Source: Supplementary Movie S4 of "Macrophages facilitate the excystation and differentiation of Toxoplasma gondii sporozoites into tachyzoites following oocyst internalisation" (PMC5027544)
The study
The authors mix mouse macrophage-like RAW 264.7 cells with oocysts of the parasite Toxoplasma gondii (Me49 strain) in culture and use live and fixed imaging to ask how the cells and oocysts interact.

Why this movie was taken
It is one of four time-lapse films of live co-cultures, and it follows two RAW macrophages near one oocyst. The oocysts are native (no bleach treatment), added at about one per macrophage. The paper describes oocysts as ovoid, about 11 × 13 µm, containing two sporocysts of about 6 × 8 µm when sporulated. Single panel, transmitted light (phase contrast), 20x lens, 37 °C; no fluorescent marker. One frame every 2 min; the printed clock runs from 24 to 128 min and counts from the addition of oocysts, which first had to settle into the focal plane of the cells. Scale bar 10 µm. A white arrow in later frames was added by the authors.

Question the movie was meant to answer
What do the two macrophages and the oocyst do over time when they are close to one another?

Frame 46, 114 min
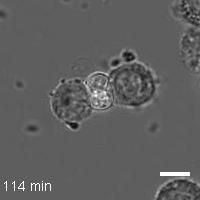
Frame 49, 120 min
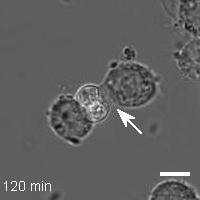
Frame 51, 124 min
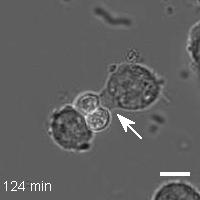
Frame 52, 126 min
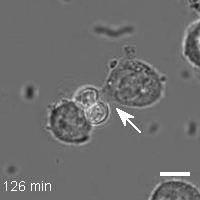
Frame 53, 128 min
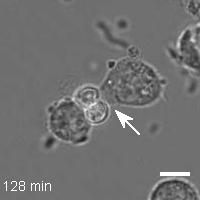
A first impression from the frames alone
Two-sided adhesion under load: the second macrophage is drawn into an elastic neck by an oocyst that the first macrophage pulls away. Seen: from 118 to 124 min the oocyst and first macrophage recede together and a pale zone between oocyst and second cell lengthens to about 5 µm. At 126 min the oocyst moves back about 2 µm and the basal granule returns with it, while a settled particle stays fixed. The taut upper edge of the neck starts at a dark knob on the second cell. That knob lies at about the corner of the oocyst contact where a refractile particle stuck at 74 min, so it may mark the old contact border and serve as a strain marker. Established: attached macrophages can pull on bound targets with actomyosin. Inference: the oocyst is a shared load in a tug-of-war between two phagocytes, and the neck could report the force each exerts. A lamella advancing from the second cell could contribute, but the paired out-and-back motion favours a bound, stretched cell side.

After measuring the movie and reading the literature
One macrophage stretches as two hold one oocyst
In the one filmed case where two macrophages hold the same parasite oocyst, the side of one cell facing it is drawn out by about 4 µm as the oocyst and the other cell swing away; the authors already marked this stretch, and the film does not show what pulls or whether the stretch is elastic.

Two macrophages hold one Toxoplasma oocyst for about an hour. Near the end one cell and the oocyst move off together, and the other cell's contact side is drawn out. This is one event in one movie. The tests that would settle its cause (membrane dye, myosin inhibitor, force measurement, release of the load) cannot be run on these films, and the tests that could be run were mixed.

The lengthening is real. A pale, granule-poor zone appears at 118 min and reaches about 4 µm. The cell edge from a dark knob to the oocyst grows from 5.2 to 9.6 µm (endpoints partly by eye). From 120 min the oocyst and first cell shift by nearly identical steps, while a settled particle stays put to about 1 px by centroid.

The elastic reading is not established. The oocyst comes back about 2 µm at 126 min, with the granule and knob moving the same way. Relative to the far half of the second cell, however, the return is sideways and the oocyst is still receding along the neck. That reference is itself imperfect, because the second cell's far side moves outward by about 2 µm over the same period. Relative to the knob the oocyst does come closer (50.5 to 47.4 px), and the upper edge shortens to 8.4 µm, while the pale zone stays at about 13 px. Recoil is therefore unresolved.

The strain markers are mixed. The granule moves against the oocyst in the first step, and its agreement over five intervals is not significant (p=0.08-0.15). The knob follows the oocyst (r=0.97 relative, n=5), but it cannot be traced to the particle of 74 min.

The likeliest account, at about even odds, is a bound cell side drawn out largely passively. Spreading by the second cell is a serious rival (about 35%): its outline grows, and fixed sections show pseudopodia along an oocyst wall. Who supplies the force is open. The first cell shows no clear leading edge, and the oocyst had jumped 11.8 px before any neck.

None of the other three movies shows such a neck; one near case in S2 ended with one cell taking the oocyst.

The source legend already reports competition and apparent stretching from 118 min, and its text stresses pseudopodia. Figures 1, 6 and S2 add no shared-oocyst case. Two macrophages on one target are also known with soft particles. What is new here is only a set of displacements, so interest is low.

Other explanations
1. Active spreading or pseudopod of cell 2, alone or dominant (about 35%).
   - For: outward movement of its far side and larger radius at 124-128 min; the source text says both cells push pseudopodia forward; electron micrographs in Fig. S2B show macrophage pseudopodia along an oocyst wall; pale zone stays long when the oocyst returns.
   - Against: the zone opens as the oocyst leaves, and the knob follows the oocyst. Ray measurements have gaps and touch debris.

2. Source of the motion: bodily swing of a weakly anchored group versus pulling by cell 1 (about even; separate from the question of stretch).
   - For swing: an 11.8 px oocyst shift at 112-114 min before any neck, and 4-6 px steps earlier; cell 1 shows no clear leading lamella.
   - Against: the settled particle is still, so stage drift is excluded; cell 1 traction cannot be excluded.

3. Focus or halo artefact (about 5%).
   - For: cell 1 defocuses at 116-118 min; grey level changes at 126 min.
   - Against: the edge is continuous over six frames.

4. Elastic tug-of-war neck that reports force, as proposed (about 10%).
   - For: knob-oocyst distance and upper edge shorten at 124-128 min (50.5 to 47.4 px; 9.6 to 8.4 µm).
   - Against: no shortening of the pale zone or axial return relative to the cell body, and no force measure.

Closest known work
- PMC5027544 (source; opened by passages, with supplement text, Figs 1, 6, S2): same event, cell and time, described as competition with apparent cytoplasmic stretching. Left as new: frame-by-frame displacements only.
- PMC8585483 (nearest other paper, opened by passages): two macrophages engaging one soft particle, RAW cells and BMDMs, citing Swanson 1999 for red cells squeezed by two macrophages. Same: two phagocytes on one target. Differs: the target deforms and force is inferred from its shape; here the target is stiff and a cell is drawn out.
- PMC7248298 (opened by passages): oocyst uptake kinetics from oocyst-macrophage distance; no shared oocyst in the passages found.
- PMC8053999 (opened by keyword): macrophages fold Candida hyphae; no shared-target passage found.
- PMC13117700 (abstract only): extension and backtracking on opsonized microneedles.
- PMC3701085 (abstract only): tethers pulled from macrophages to measure membrane elasticity.

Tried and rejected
- Elastic recoil at 126 min: not established. Absent relative to the cell body and in the pale zone, partly present relative to the knob. My first version called it rejected; a check shows the cell-body reference itself moves outward, so I now call it unresolved.
- Granule as strain marker: opposes the oocyst in the first step; p=0.08-0.15.
- Knob as a mark left at 74 min: not supported; similar dark knobs occur on cell 1 from 112 min.
- Stage drift: rejected, settled particle fixed.
- Bottom-right cell as a reference: jitters by up to 3 px in x, so not used.
- Variance segmentation for cell 2 area: merged with debris and arrow, not used. Halo rays have failed angles.
- Repeat in S1-S3: none.
- Literature searches for phagocyte tug-of-war or pulling: no closer match than PMC8585483.

